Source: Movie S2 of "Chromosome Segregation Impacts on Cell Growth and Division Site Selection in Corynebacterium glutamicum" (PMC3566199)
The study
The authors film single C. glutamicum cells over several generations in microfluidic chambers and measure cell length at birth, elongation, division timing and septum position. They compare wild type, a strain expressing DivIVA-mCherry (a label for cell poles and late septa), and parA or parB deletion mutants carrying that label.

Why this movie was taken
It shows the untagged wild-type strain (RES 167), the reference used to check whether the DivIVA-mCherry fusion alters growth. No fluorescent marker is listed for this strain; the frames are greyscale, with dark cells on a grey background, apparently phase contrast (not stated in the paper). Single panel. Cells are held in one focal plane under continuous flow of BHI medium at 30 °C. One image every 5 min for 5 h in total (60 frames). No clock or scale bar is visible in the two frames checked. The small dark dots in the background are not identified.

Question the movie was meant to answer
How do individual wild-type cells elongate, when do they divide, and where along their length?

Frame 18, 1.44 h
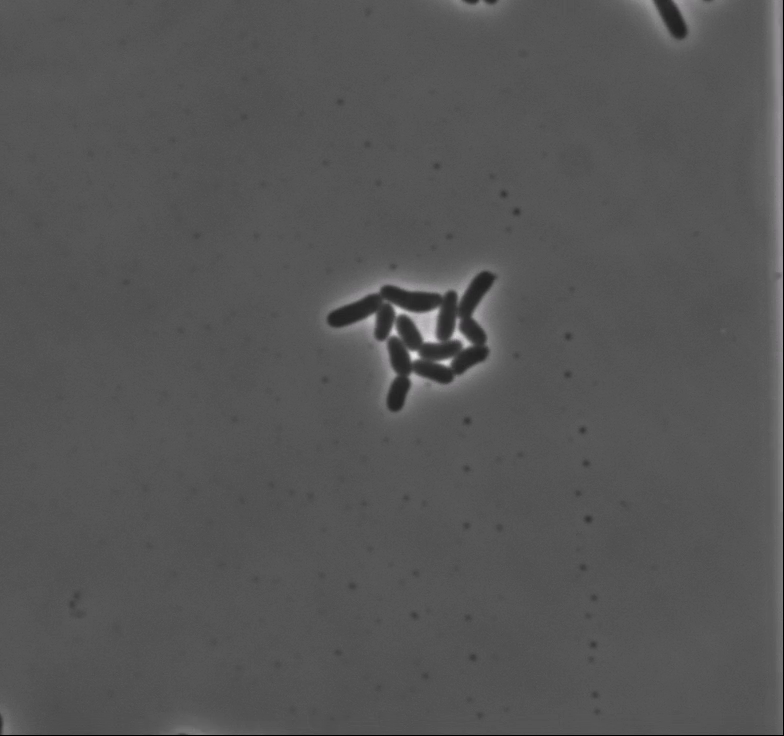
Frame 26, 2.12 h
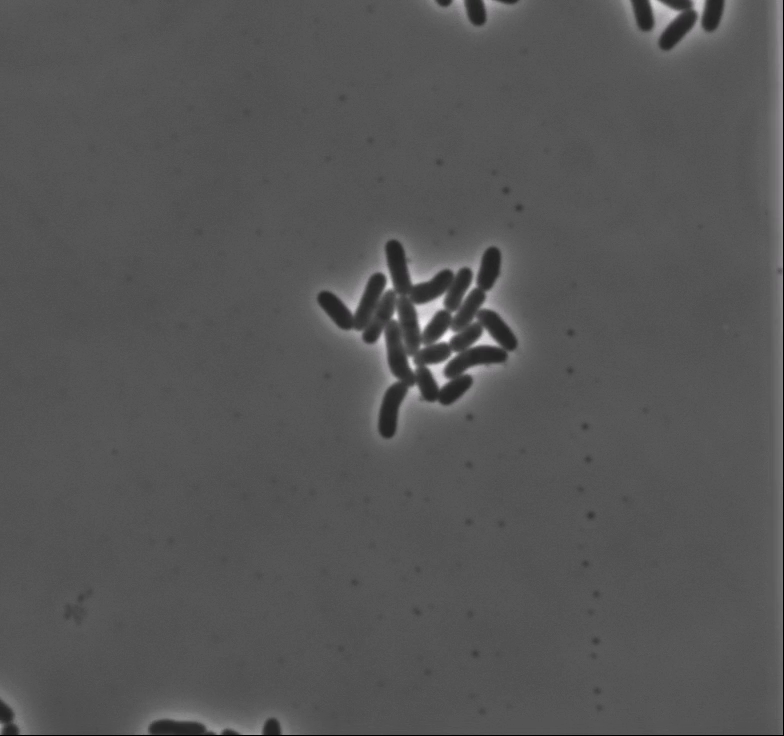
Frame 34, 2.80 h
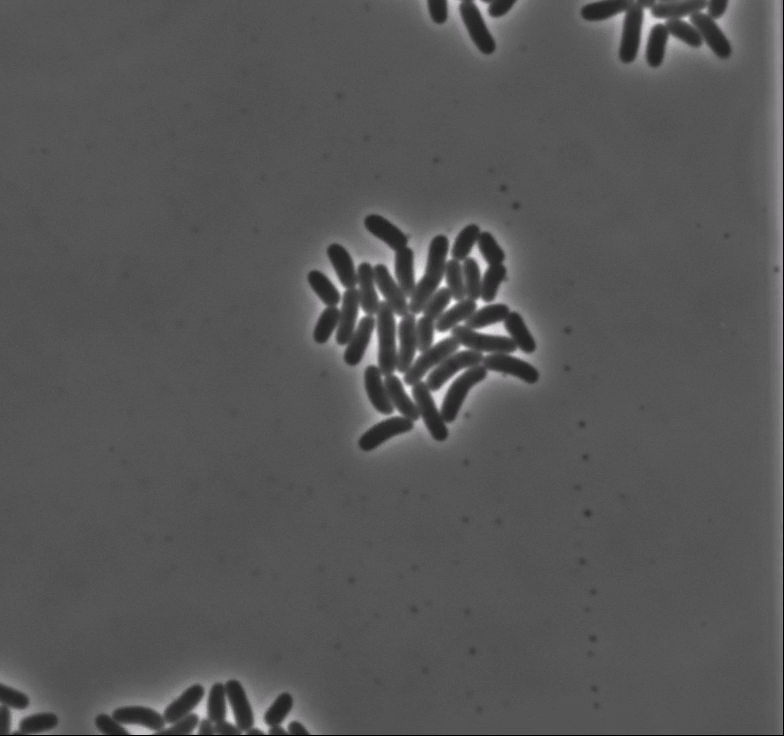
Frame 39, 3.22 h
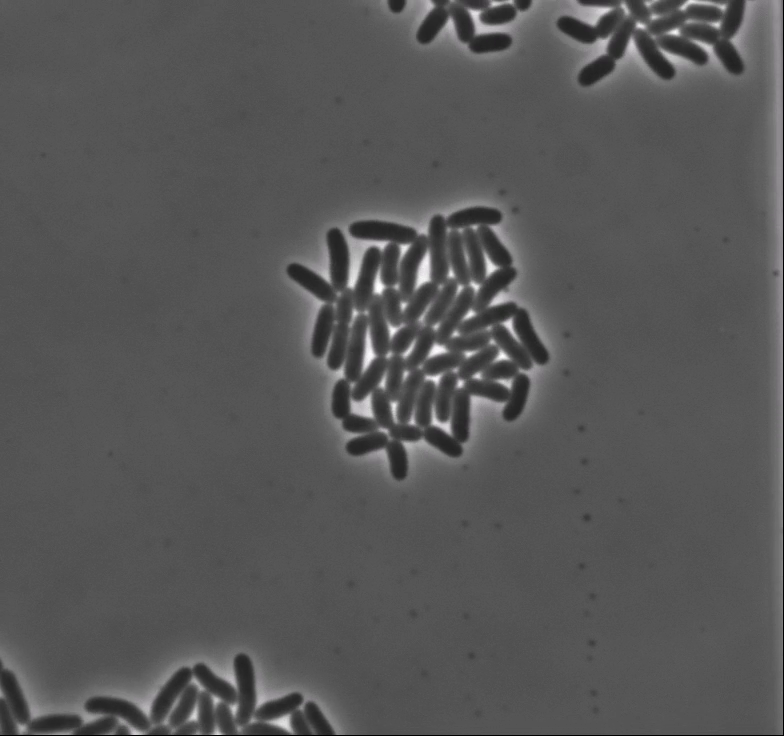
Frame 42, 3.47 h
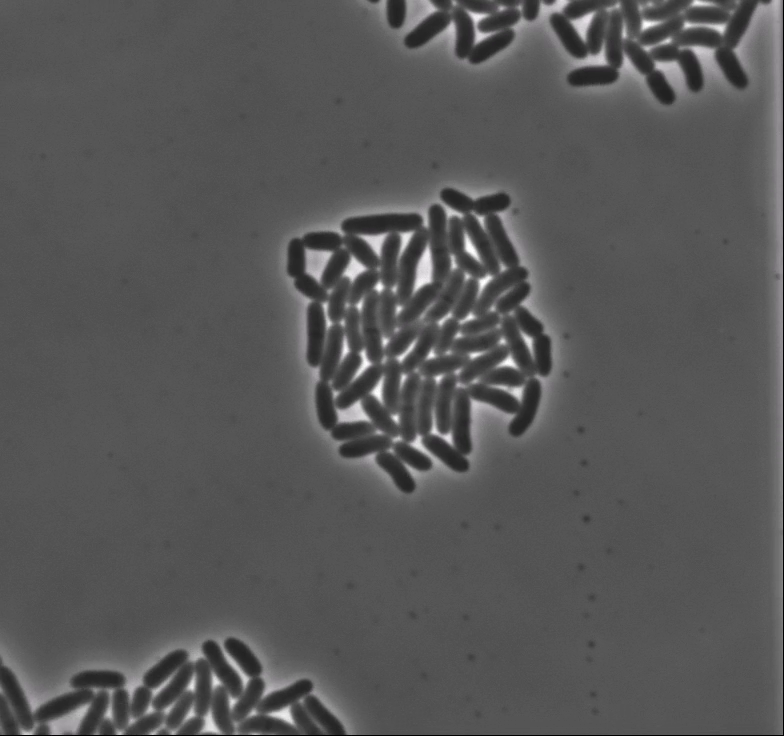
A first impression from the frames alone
When a margin cell divides unequally, the longer daughter usually takes the outer, probably older, pole. Seen: the left in-line cell (0.93 h) and the upright cell (1.36 h) each gave a long outer and a short inner daughter. In both, the inner end was the new pole from the previous split, so the long daughter took the older pole. The outlying curved rod (2.97 h), the bowed and top-row rods (4.32 h) and the upper-left rod (4.41 h) also left the shorter daughter inside. At least one upper-left rod did the reverse (4.15 h), and the outermost left and upright rods of the next round split almost equally. Inference: septum scatter may be polarised rather than random, either because the older pole extends more before or after the septum is placed, or because the outer pole is free to grow while the inner pole is blocked. Outer position and pole age are confounded here, and clear margin cases were easier to notice. The background asks where cells divide but does not state a direction of asymmetry.

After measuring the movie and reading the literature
Older cell end may get longer daughter
In one wild-type colony of the rod-shaped bacterium Corynebacterium glutamicum the daughter keeping the mother's older end was the longer one in 28 of 42 divisions, a small bias that is not limited to the colony edge and is not yet statistically secure.

Corynebacterium glutamicum grows from its ends, and each division makes two new ends, so every cell has an older and a younger pole. The first reader saw that unequally dividing edge cells usually left the long daughter at the outer, probably older, end, and asked whether pole age or free space was responsible.

The tests that count against this come first. When the three reader cases that fall in my sample are left out, the old-pole daughter is longer in 25 of 39 divisions (p=0.11), the six sublineages give p=0.41, and margin cells with a free old end are 9 of 16. The margin rule therefore rests on its founding examples. Scoring was not blinded.

The examples themselves are real. Following every division of the first three generations, the left in-line cell split 41:23 px and the upright cell 48:26, long side old; the outlying curved rod was only 38:33. Over all 42 divisions the old-pole daughter is longer in 28, a mean split of 52:48, with 12 to 4 beyond |A|=0.1. Generation 2 is even, 6 of 12. In the DivIVA-mCherry movie, one colony gives 11 of 15, not significant alone. Pooled without the reader's cases it is 36 of 54, p=0.020, if divisions are independent.

If the bias is real, it is not an edge effect: cells abutted at both ends give 15 of 20. Only three cells had a free new end (1 of 3 old-long), so a small effect of freedom remains possible.

The cause is untested. Background specks stuck to two cells served as wall markers through three cell cycles, and the old-pole side mostly lengthened more: 9 against 5 px, 12.8 against 7.5, and, by eye, about 28 against 6. The first comparison reverses or vanishes if started at frames 18 or 19, when the speck was poorly located. More importantly, two of these three cells then produced a longer new-pole daughter. Old-pole growth did not predict daughter size there, so septum placement may matter as much.

The source paper reports off-centre septa but measures to the nearest pole, which removes direction; its Figs 1, 2 and S1 do not separate pole ages. Stronger old-pole wall synthesis in this species is published, and in mycobacteria the old-pole sister is larger. What would be new is only the direction of daughter size in C. glutamicum, a plausible but unproven new case of a known kind. Blinded re-scoring of a larger lineage data set by pole age would settle it.

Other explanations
(1) Random septum scatter plus choice of clear cases: fits 25/39 (p=0.11), sublineage p=0.41 and generation 2 at 6/12; weakened by S1 11/15 and pooled 36/54, p=0.020 without the chosen cases. About 35%.
(2) Outer/free pole effect: predicts no bias when both ends abut, but those cells are 15/20, and margin cells without the reader's cases only 9/16. The three cells with a free new end are 1/3 old-long, so a small part is not excluded. About 5-10% as main cause.
(3) Measurement artefact (touching ends, V-snap bend, unblinded clicks): overlays checked; S1 used DivIVA spots instead; bias stays in divisions beyond twice the jitter SD (19/28, 12:2 at |A|>0.1). About 10%; overlaps with (1).
(4) Septum placed off-centre independently of growth, as proposed for mycobacteria (PMC3989709): compatible with the speck cells; not testable here without an FtsZ marker.

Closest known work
Nearest: PMC8594916 (opened; eLife 2021, C. glutamicum). HADA covers a larger area at the old pole; septum position relative to the new pole is extracted and a division-asymmetry distribution used. Left as new: which pole's daughter is longer; the passages read do not say, and the appendix figures were not seen.
PMC5461407 (opened): old pole makes more peptidoglycan; septa often off midcell; no daughter-size direction.
PMC3989709 (opened; review): slightly elevated old-pole growth in C. glutamicum, citing Sieger 2013 (not opened); rival mycobacterial accounts.
PMC5871693 (opened; mycobacteria review): old-pole 'accelerator' sister is larger. Same phenomenon, other genus.
PMC12393619 (opened; preprint): constructs that put Wag31 at one pole shift the septum toward the Wag31-free pole. Same direction if the old pole holds more Wag31, but engineered strains.
PMC8262863 (opened): nothing on this point in the passages returned.
PMC6978421 (not opened; abstract): mycobacterial new-pole lag sets growth asymmetry.

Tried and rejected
Automatic threshold/Hessian segmentation merged touching cells; replaced by lineage-based midlines with automatic end detection. The margin-only rule failed (9/16 without the reader's cases). No link with total daughter length, r=-0.02. The automatic speck finder failed on L2aL and was unreliable on Ua f18-19; L2aL was redone by eye. Abnormal S1 cell b_out was kept; without it 11/14, mean +0.057. Not run: blinded re-scoring, par-mutant movies, FtsZ or pulse-label test (no such data).

